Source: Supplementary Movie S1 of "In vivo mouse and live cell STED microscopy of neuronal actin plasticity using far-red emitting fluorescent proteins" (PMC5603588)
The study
The authors test far-red fluorescent proteins fused to actin-binding tags for STED imaging of neuronal actin, in cultured hippocampal neurons and in the cortex of living mice.

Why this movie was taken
It is the in vivo time-lapse. A wild-type C57BL/6 mouse received AAV in the visual cortex carrying Lifeact-mNeptune2 under the neuron-specific hSyn promoter; about 3 weeks later it was anaesthetised and imaged through a cranial window. A single panel shows a dendritic branch with spines in layer 1, 6 µm deep. The red-to-yellow colour scale is one channel: Lifeact-mNeptune2, marking filamentous actin (brighter means more signal). Each frame is a maximum projection of 4 z-slices 500 nm apart; 17 time points within 55 min. Frames were registered and bleach-corrected, so overall brightness over time is not a raw measure. Recorded pixel size 30 nm; no scale bar or clock is printed. Excitation 560 nm, STED 732 nm.

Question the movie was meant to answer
How do the actin-labelled dendrite and its spines look over about an hour of repeated STED imaging in the living brain, and does anything differ between time points?

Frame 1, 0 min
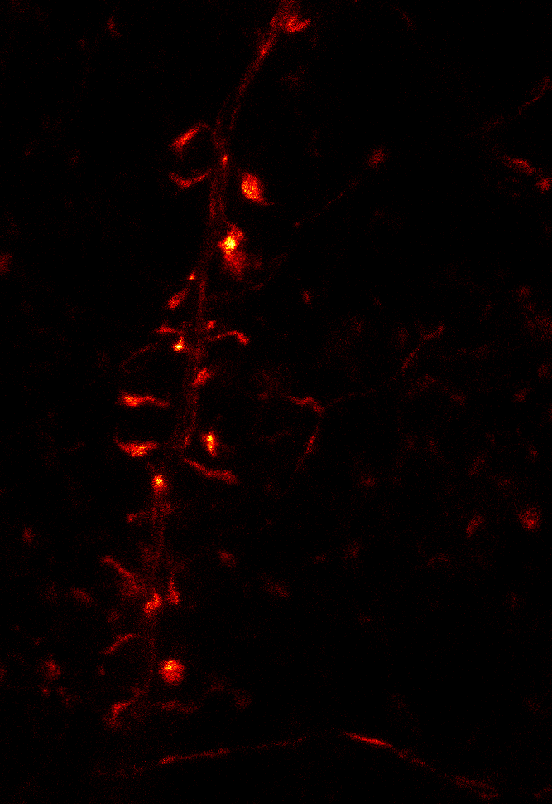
A stretch of cortical dendrite is holding most of its filamentous actin in its spines, the small protrusions that receive most excitatory synapses. Lifeact-mNeptune2 is strong in the spine heads and much weaker in the shaft, where it is faintly concentrated along the two edges in places, suggesting actin beneath the membrane. In other work, most actin in a spine belongs to a dynamic pool that turns over in under a minute, with a stable pool that takes about 17 minutes (PMC4122166). A spine can therefore keep its overall form while much of its actin is replaced, or can change shape when assembly and disassembly shift.

This branch carries a mixed population: large rounded heads, stubby protrusions close to the shaft, and long-necked spines with elongated or bent heads. One faint, curved process without a clear head may be a filopodium, and one elongated, cupped head bears a fine upturned extension at its outer tip. Some heads seem detached, probably because their necks are too thin, too dim or outside the shallow imaged volume. The surrounding spots and thin processes, including one crossing beyond the dendrite's lower end, probably belong to other labelled dendrites or axons.

The shaft is continuous, without obvious beading that would suggest injury. The coming hour tests whether these shapes persist or remodel, and whether repeated STED exposure harms the dendrite.

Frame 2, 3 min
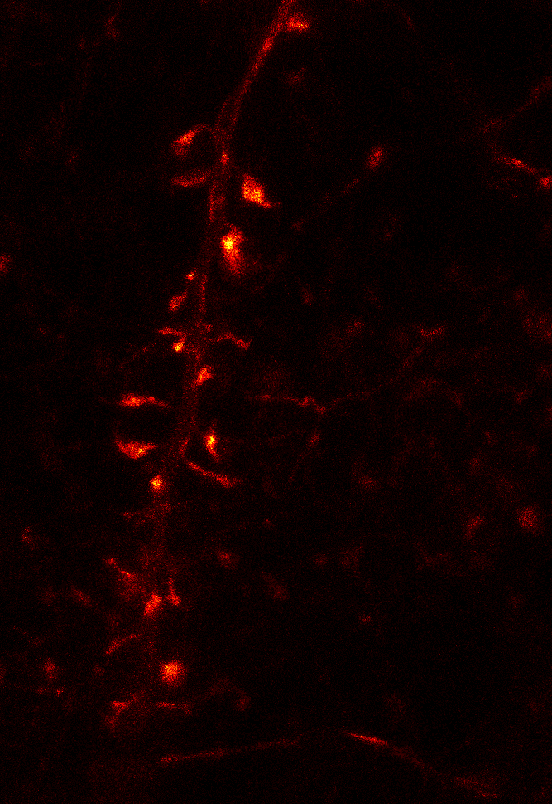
Over these three minutes the dendrite keeps its spines: each prominent head is still in place at its position along the shaft, and the bent and long-necked ones hold their overall form. Because most spine actin in other work is replaced in under a minute, with only a smaller pool lasting longer, these shapes are probably maintained largely by balanced assembly and disassembly rather than by static filaments.

The differences are at the margins. The large head beside the upper shaft shows more Lifeact signal in the short point at its lower edge. The big head below it keeps its bright upper part, and moderately strong signal reaches further into its dimmer lower lobe. The cupped head keeps the fine extension on its outer tip. The possible filopodium and a small spot against the mid-shaft have faded; actin could be shifting within them, but the background is also brighter at this time point, which hides faint structures. Nearby processes from other cells dim in one part and fill in along another, so a slight change in the depth sampled is at least as likely. Later frames must show whether any of this lasts. The shaft remains continuous and unbeaded.

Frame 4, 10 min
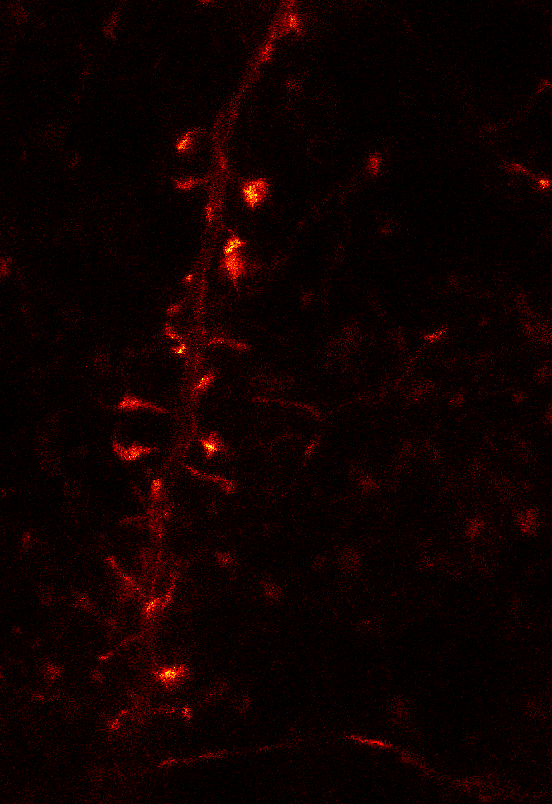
The spines are keeping their places while actin appears to redistribute inside individual heads. The second large head beside the upper shaft develops a notch in its outer side, and its Lifeact signal now forms a strong upper cap and a lower lobe tapering to a point. Opposite the uppermost large head, an arched spine whose signal lay along a long oblique bar bends at 7 min and has gathered it into a compact, brighter knob by 10 min. Lower down, a narrow head has become broader with short corners, and the cupped head of a long-necked spine opposite it thickens the base of its fine outer extension into a small hook. Local assembly of branched filaments pushing on the membrane would probably produce such changes within minutes, without any spine being gained or lost.

The point on the uppermost large head, which strengthened at 3 min, weakened and is now gone, so that was not lasting growth. It may have retracted or left the imaged depth; the neck of the arched spine and some background processes also faded. Depth could therefore explain part of the reshaping too. The shaft remains continuous and unbeaded.

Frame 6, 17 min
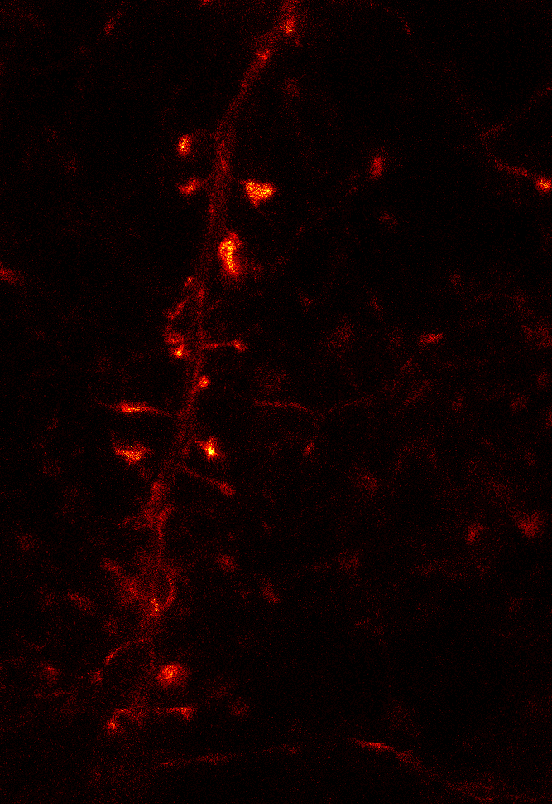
The spine heads keep redistributing their actin while the spines stay in place. The uppermost large head shows the clearest stepwise change: it was rounded, then put out a corner on its outer upper side, and is now a broad wedge filled with Lifeact signal. Its stepwise progress fits local actin assembly pushing the membrane outward, though a tilt of the head in the tissue could look similar. In the head below, the separate cap and lobe have merged into one curved band and the lower point has gone, so its two-part arrangement at 10 min was short-lived.

The hook on the cupped long-necked spine thins as its head becomes more compact, but a fine extension still rises from the same outer corner. This thin protrusion has outlasted its thickening, as a slender actin core would if only its base had briefly filled with filaments. Its neighbour has narrowed and shows a faint extension from its tip, while a thin spine opposite has gathered signal into a small end-knob.

Spines along the lower shaft have blurred and background processes changed unevenly, so shifting depth probably contributes. The shaft shows no beading.

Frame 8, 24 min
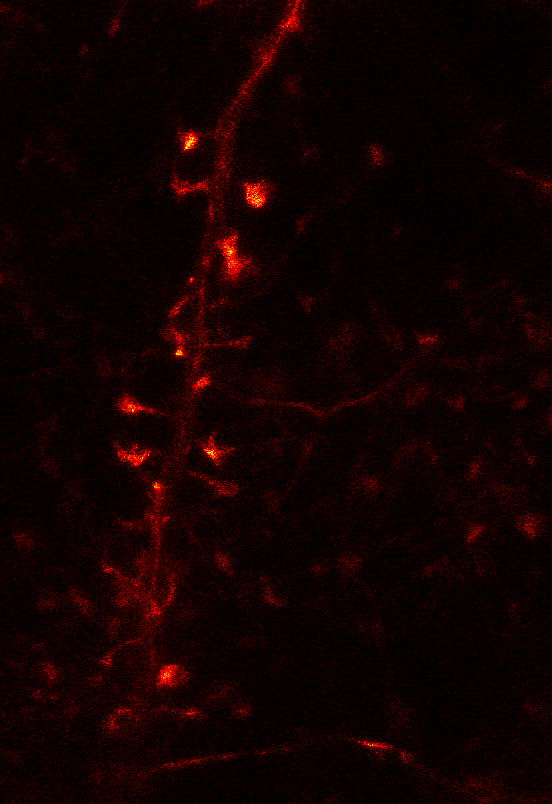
Individual spine heads keep reshaping, but their protrusions mostly do not last. The uppermost large head loses its outer corner in two steps and is compact again, so the stepwise growth noted at 17 min was reversible, not lasting enlargement. The head below pinches into an hourglass by 21 min and keeps that waist, with a new side point on its lower lobe. The small head opposite the uppermost one gains about half as much Lifeact signal again between 21 and 24 min. The two large heads nearby do not brighten with it, so local filament assembly or a small change in this head's depth is more likely than a brighter image overall.

Further down, the elongated head loses its tip extension and gathers its signal into a rounded bulb. On its cupped neighbour, the fine outer extension lengthens into a thin curved process at 21 min, then shortens to a blunt raised corner by 24 min. The thin spine opposite has lost its end-knob. Brief actin assembly followed by disassembly or retraction would probably explain this.

A fine arc also rises from the spine below the small bright head, short at 21 min and nearly reaching that head at 24 min; it could be a filopodium-like extension or a neck coming into the imaged depth. The lower shaft has sharpened while background processes changed unevenly, so depth still contributes. The shaft remains unbeaded.

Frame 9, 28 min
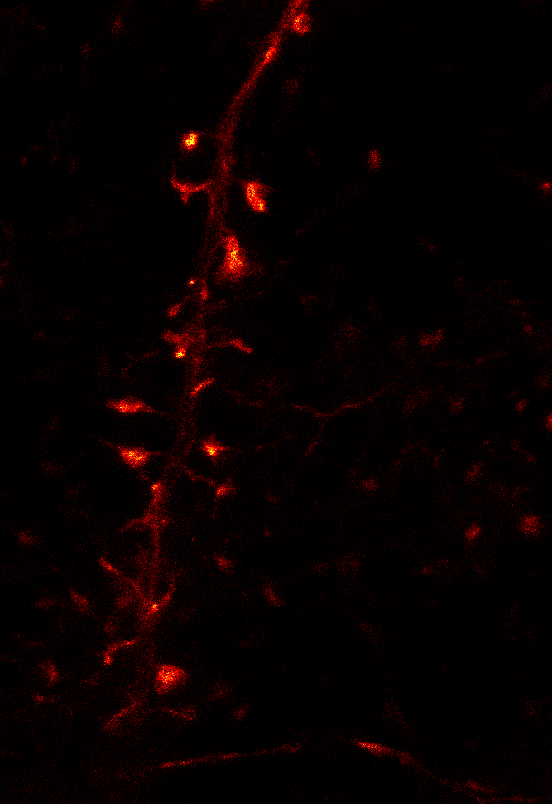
The spine heads continue to exchange one shape for another while staying at their sites. The second large head loses the waist and side point it had at 24 min and is now a single mass, narrow above and broad below, so that hourglass lasted only minutes. The uppermost large head changes from compact to an oblique bar, with Lifeact signal strongest along its shaft-facing side and lower tip.

Further down, the long-necked head stretches from a bulb into a spindle with a pointed tip. The cupped head beneath it fills in, and the extension at its outer corner is long and thin again, now pointing outward rather than curving upward. The star-shaped head opposite loses its upward point. Small actin-driven protrusions probably form and collapse independently in each head, since neighbours change in different directions.

A compact spot on the upper shaft, above all the large heads, roughly doubles its peak Lifeact signal while the large heads barely change in total. It could be filaments gathering within the shaft or a spine pointing along the imaging axis.

The fine arc between the upper spines is still present. However, a crossing process has faded along one part while its side branch became clearer, so altered depth probably contributes. The shaft remains continuous and unbeaded.

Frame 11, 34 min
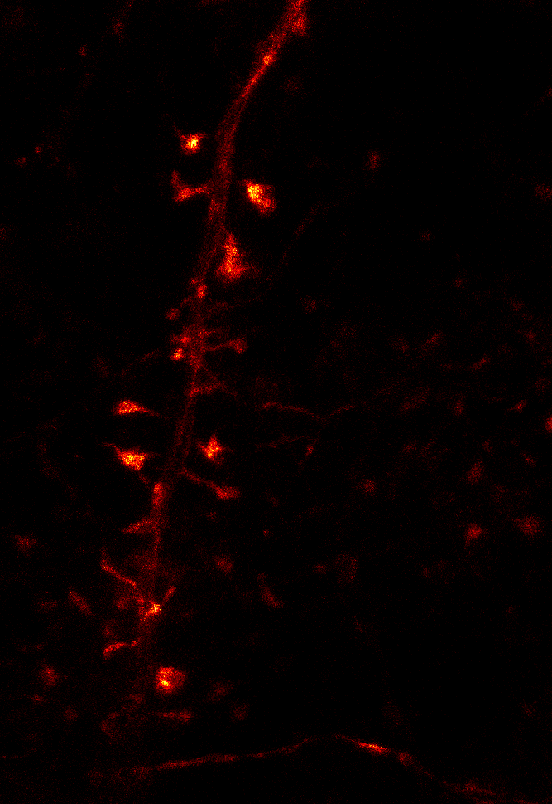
The spines keep their sites while actin shifts within individual heads. In the uppermost large head, the strongest Lifeact signal moves from the lower tip to the upper, shaft-facing end by 31 min and stays there as the bar broadens into a wedge, probably because the main zone of filament assembly has moved. The head below keeps its narrow top and broad base, so this form has outlasted its earlier hourglass.

Further down, the long-necked spindle holds until 31 min, then draws in its pointed tip and becomes compact. The cupped head keeps its outer extension throughout, making this point longer-lived than most. The star-shaped head opposite regains its upward point, and a bent mid-shaft spine now ends in a rounder head. Between them, a stubby mid-shaft spine loses its bright head and by 34 min is drawn out into a thin process, which meets another fine line angling away from the shaft. Its filaments may be reorganising into a filopodium-like extension, or a separate fibre may lie across it.

The fine arc between the upper spines has largely gone by 31 min, leaving a short prong on the lower spine, so it was not a lasting connection. It may have retracted or left the imaged depth: the crossing process beyond the dendrite's lower end fills its gap while others fade. The shaft remains unbeaded.

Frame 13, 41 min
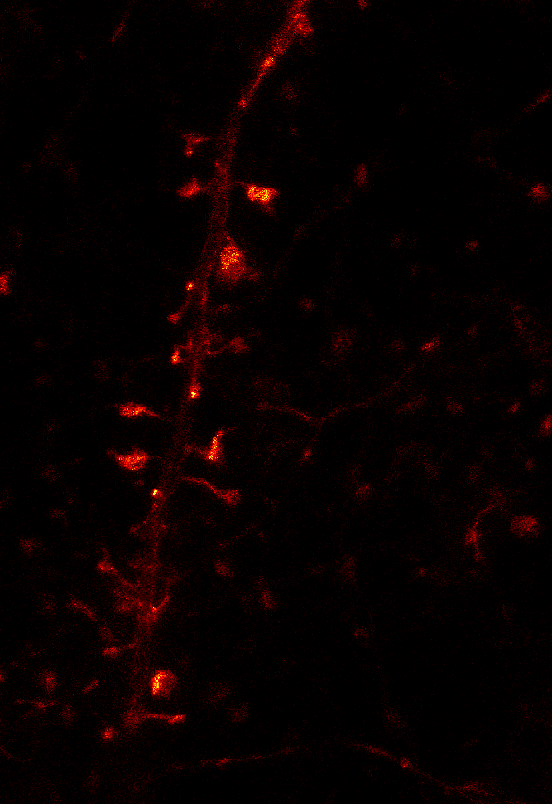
The spines stay at their sites, but much of the visible change comes abruptly between 38 and 41 min. The small bright head opposite the uppermost large one loses about 60% of its Lifeact signal and leaves a thin bracket, while the dendrite's lower end and a side process there sharpen, the crossing process fades and new background processes appear. So many simultaneous changes point to a shift in the imaged depth, which may have taken this head partly out of the volume. Its close neighbours dim far less, however, so real loss of filaments in this head is also possible.

The star-shaped head offers partial evidence for remodelling. Its upward point has become a curved process by 38 min, before the abrupt shift; by 41 min the head is drawn out along that direction from about 0.7 to 1.0 µm, as sustained actin assembly would do, though this step could include a tilt. The narrow-topped large head keeps its form until 38 min, then rounds up.

The thin process from the stubby mid-shaft spine extends further by 38 min, almost to the end of a neighbouring branched fibre, but at 41 min a compact bright head sits at its base and the process is no longer visible. Retraction or depth could explain this. The shaft remains unbeaded.

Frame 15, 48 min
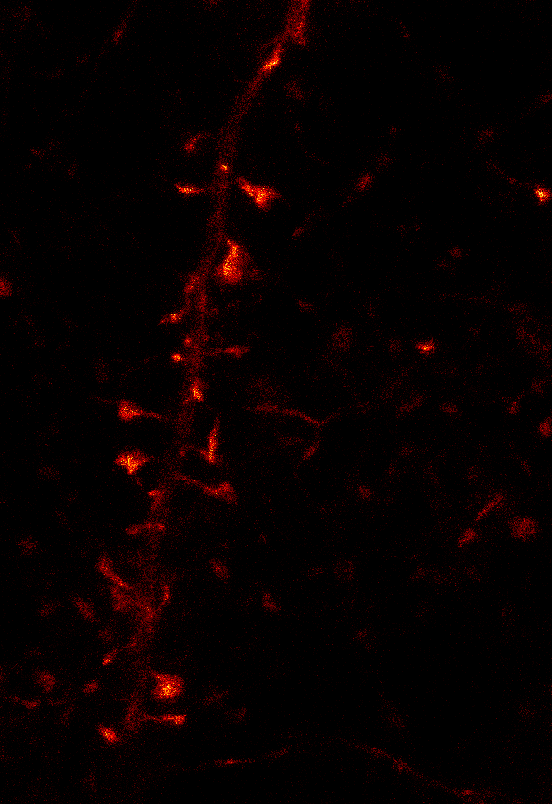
The spine heads go on reshaping in both directions while their spines stay in place. The star-shaped head, already drawn out at 41 min, stays about 1 µm long but becomes slimmer: a tapered spindle by 45 min and a thin rod by 48 min, with less total Lifeact signal. Its actin may be reorganising along one axis, although a head turning edge-on or leaving the imaged depth would look similar.

The second large head shows that its rounding at 41 min was brief, as it regains its narrow top and broad base by 45 min and keeps them. The uppermost large head becomes a wedge tapering toward the shaft, with Lifeact signal reaching into its neck region. The cupped head raises its outer extension at 45 min, then no longer shows this long-lived thin protrusion at 48 min, when its signal narrows to a point on the side away from it.

The small head opposite the uppermost large one partly brightens at 45 min before dimming again. Spine actin can reassemble within such an interval, so this recovery does not tell a depth shift from loss and regrowth of filaments. A compact spot on the shaft beside the uppermost spines also strengthens over the interval. The branched background process loses signal along one arm, so depth still contributes. The shaft remains continuous and unbeaded.

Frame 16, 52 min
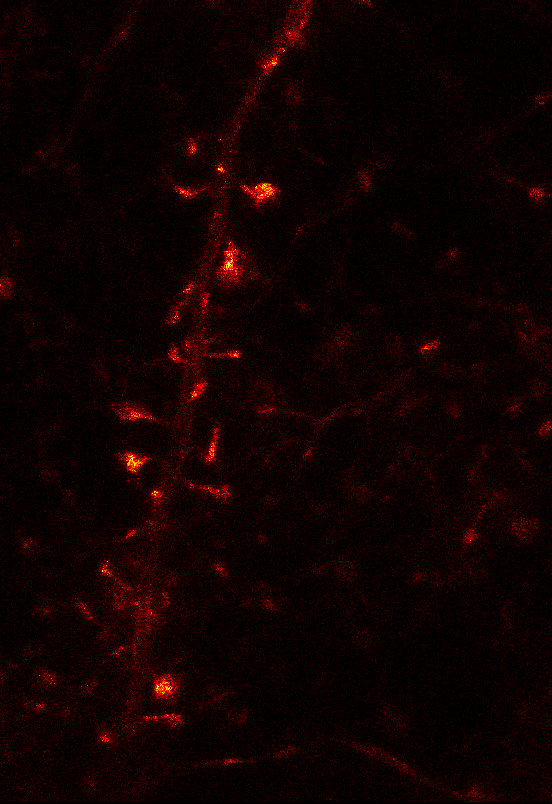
The spines hold their sites while actin and head shape keep fluctuating. The uppermost large head ends its wedge phase: it rounds up on a narrower neck, and its strongest Lifeact signal moves from the lower part into the outer head. The head below keeps its narrow top and broad base, but its brightest signal shifts from the base toward the middle and top, so actin probably redistributes even while the outline is roughly stable.

Further down, the long-necked head stretches from a bulb back into the pointed spindle it showed around 28 to 31 min, suggesting it moves between a few recurring forms. The rod that was once the star-shaped head stays thin, so its earlier elongation has levelled off.

Several lower spines dim, while the branched background process regains signal along one arm, so depth or tilt probably contributes. The shaft remains continuous and unbeaded, with no visible sign of injury from repeated STED imaging.

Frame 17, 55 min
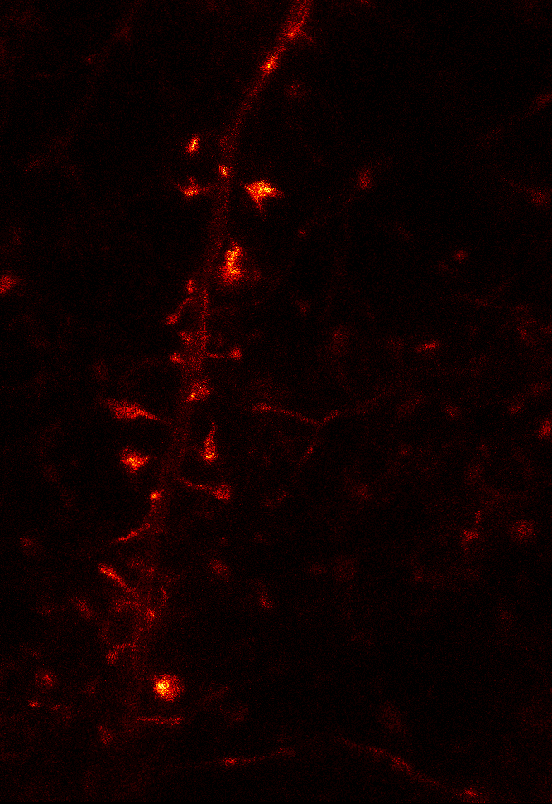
The spines end the hour at their sites, still changing shape. The uppermost large head, round at 52 min, is now angular, with a new point on its lower side and a sharper outer corner, probably from local filament assembly pushing out the membrane. The head below keeps its elongated form, though its upper part has filled out with Lifeact signal. The former star-shaped head shortens from about 1.0 to 0.8 µm and swells at its lower end into a club, so its rod phase was temporary or it has turned in the tissue. The long-necked head spreads into a longer, broader and dimmer form, while the cupped head loses its sharp corners. The small head opposite the uppermost one brightens again.

The lower spines do not change together: a thin upper one gains signal along its length and a curved one below it becomes clearer, while the two nearest the dendrite's lower end dim. Different parts of the branch therefore probably sit at slightly different depths, and dimming alone is not evidence of actin loss.

Across the movie, spine positions outlast head shapes: most points and lobes came and went within minutes, without clear gain or loss of a major spine. Exceptions include the cupped head's outer extension, seen with changing length from 0 to 45 min, and the upper-shaft spot, which stayed strong from 28 min. The unbeaded shaft shows no overt injury, though subtler effects of repeated STED imaging on actin cannot be excluded.

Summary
Spines hold most of this dendrite's Lifeact-labelled filamentous actin. In other work, most spine actin turns over in under a minute and a stable pool in about 17 minutes (PMC4122166), so a spine can persist while its head changes shape. Here the prominent spines stayed at their sites for 55 min while their heads reshaped independently. The uppermost large head was rounded at 0 min, wedge-shaped at 17, compact at 24, an oblique bar at 28, a wedge again at 34, rounded at 52 and angular at 55. The head below formed a cap and lobe (10 min), a curved band (17), an hourglass (21 to 24) and then mostly a narrow-topped form. A star-shaped head further down lengthened from about 0.7 to 1.0 µm between 38 and 41 min, slimmed into a rod by 48 and became a club by 55. A small head opposite the uppermost one gained about half its signal again at 24 min, held it to 38 min, then lost about 60% by 41. Most points and lobes lasted only minutes, probably reflecting local filament assembly and disassembly. Drift in depth and tilt contributed, most obviously at 41 min. The shaft remained continuous and unbeaded.

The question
Partly answered. Actin-rich heads, thin necks and a weaker shaft remain resolvable from 0 to 55 min, and time points clearly differ: head outlines and the Lifeact distribution within them change, while major spines show no clear gain or loss. This fits in vivo STED of cortex with other labels, where spines were mostly stable over 30 to 120 min while individual heads grew and shrank (PMC8903838). The two upper large heads show the changes best (0, 17, 28, 48 and 55 min), along with the star-shaped head (28 versus 48 min). The movie cannot fully separate remodelling from shifts in a thin imaged volume: background processes fade and return, and the top and bottom of the branch drift by different amounts, up to about 0.4 µm. The background level also steps at 3, 28 and 52 min, so faint processes compare poorly across those times. The unbeaded shaft argues against gross injury, but without an unexposed control, subtle STED or Lifeact effects remain open; Lifeact can alter neuronal growth in culture (PMC5690639). Bleach correction prevents conclusions about total actin.

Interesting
1. The star-shaped head put out a curved process (38 min), lengthened in one step (41 min), then slimmed to a rod (48 min) while losing about a fifth of its signal. Directional assembly could explain this, as could the head turning edge-on, since the lengthening coincides with the 41 min shift. Confidence: moderate in the shape change, low in the cause. Test: three-dimensional STED with a membrane label and an Arp2/3 inhibitor.

2. The cupped head bore a thin extension on its outer corner from 0 to 45 min, changing in length and swinging from upward to outward at 28 min, and no longer showed it at 48 min. It could be a long-lived spinule or head filopodium; in other work, long-lived spinules (a minute or more) preferentially contact neighbouring boutons (PMC9895827). Confidence: moderate that the extension is real and persistent, low on its role. Test: label presynaptic axons in a second channel, with electron microscopy of the same spine afterwards.

3. Compact Lifeact spots sit on the upper shaft. One near the uppermost spines is strong at 0 min, fades by 10 and returns from 45 to 55 min; one higher up is weaker early, roughly doubles at 28 min and stays strong to 55 min. They could be shaft actin patches, which in other work can stall lysosomes (PMC6669925), or spines pointing along the imaging axis. Confidence: high in the brightness changes, low in the identity. Test: deeper z-stacks with membrane and organelle markers.

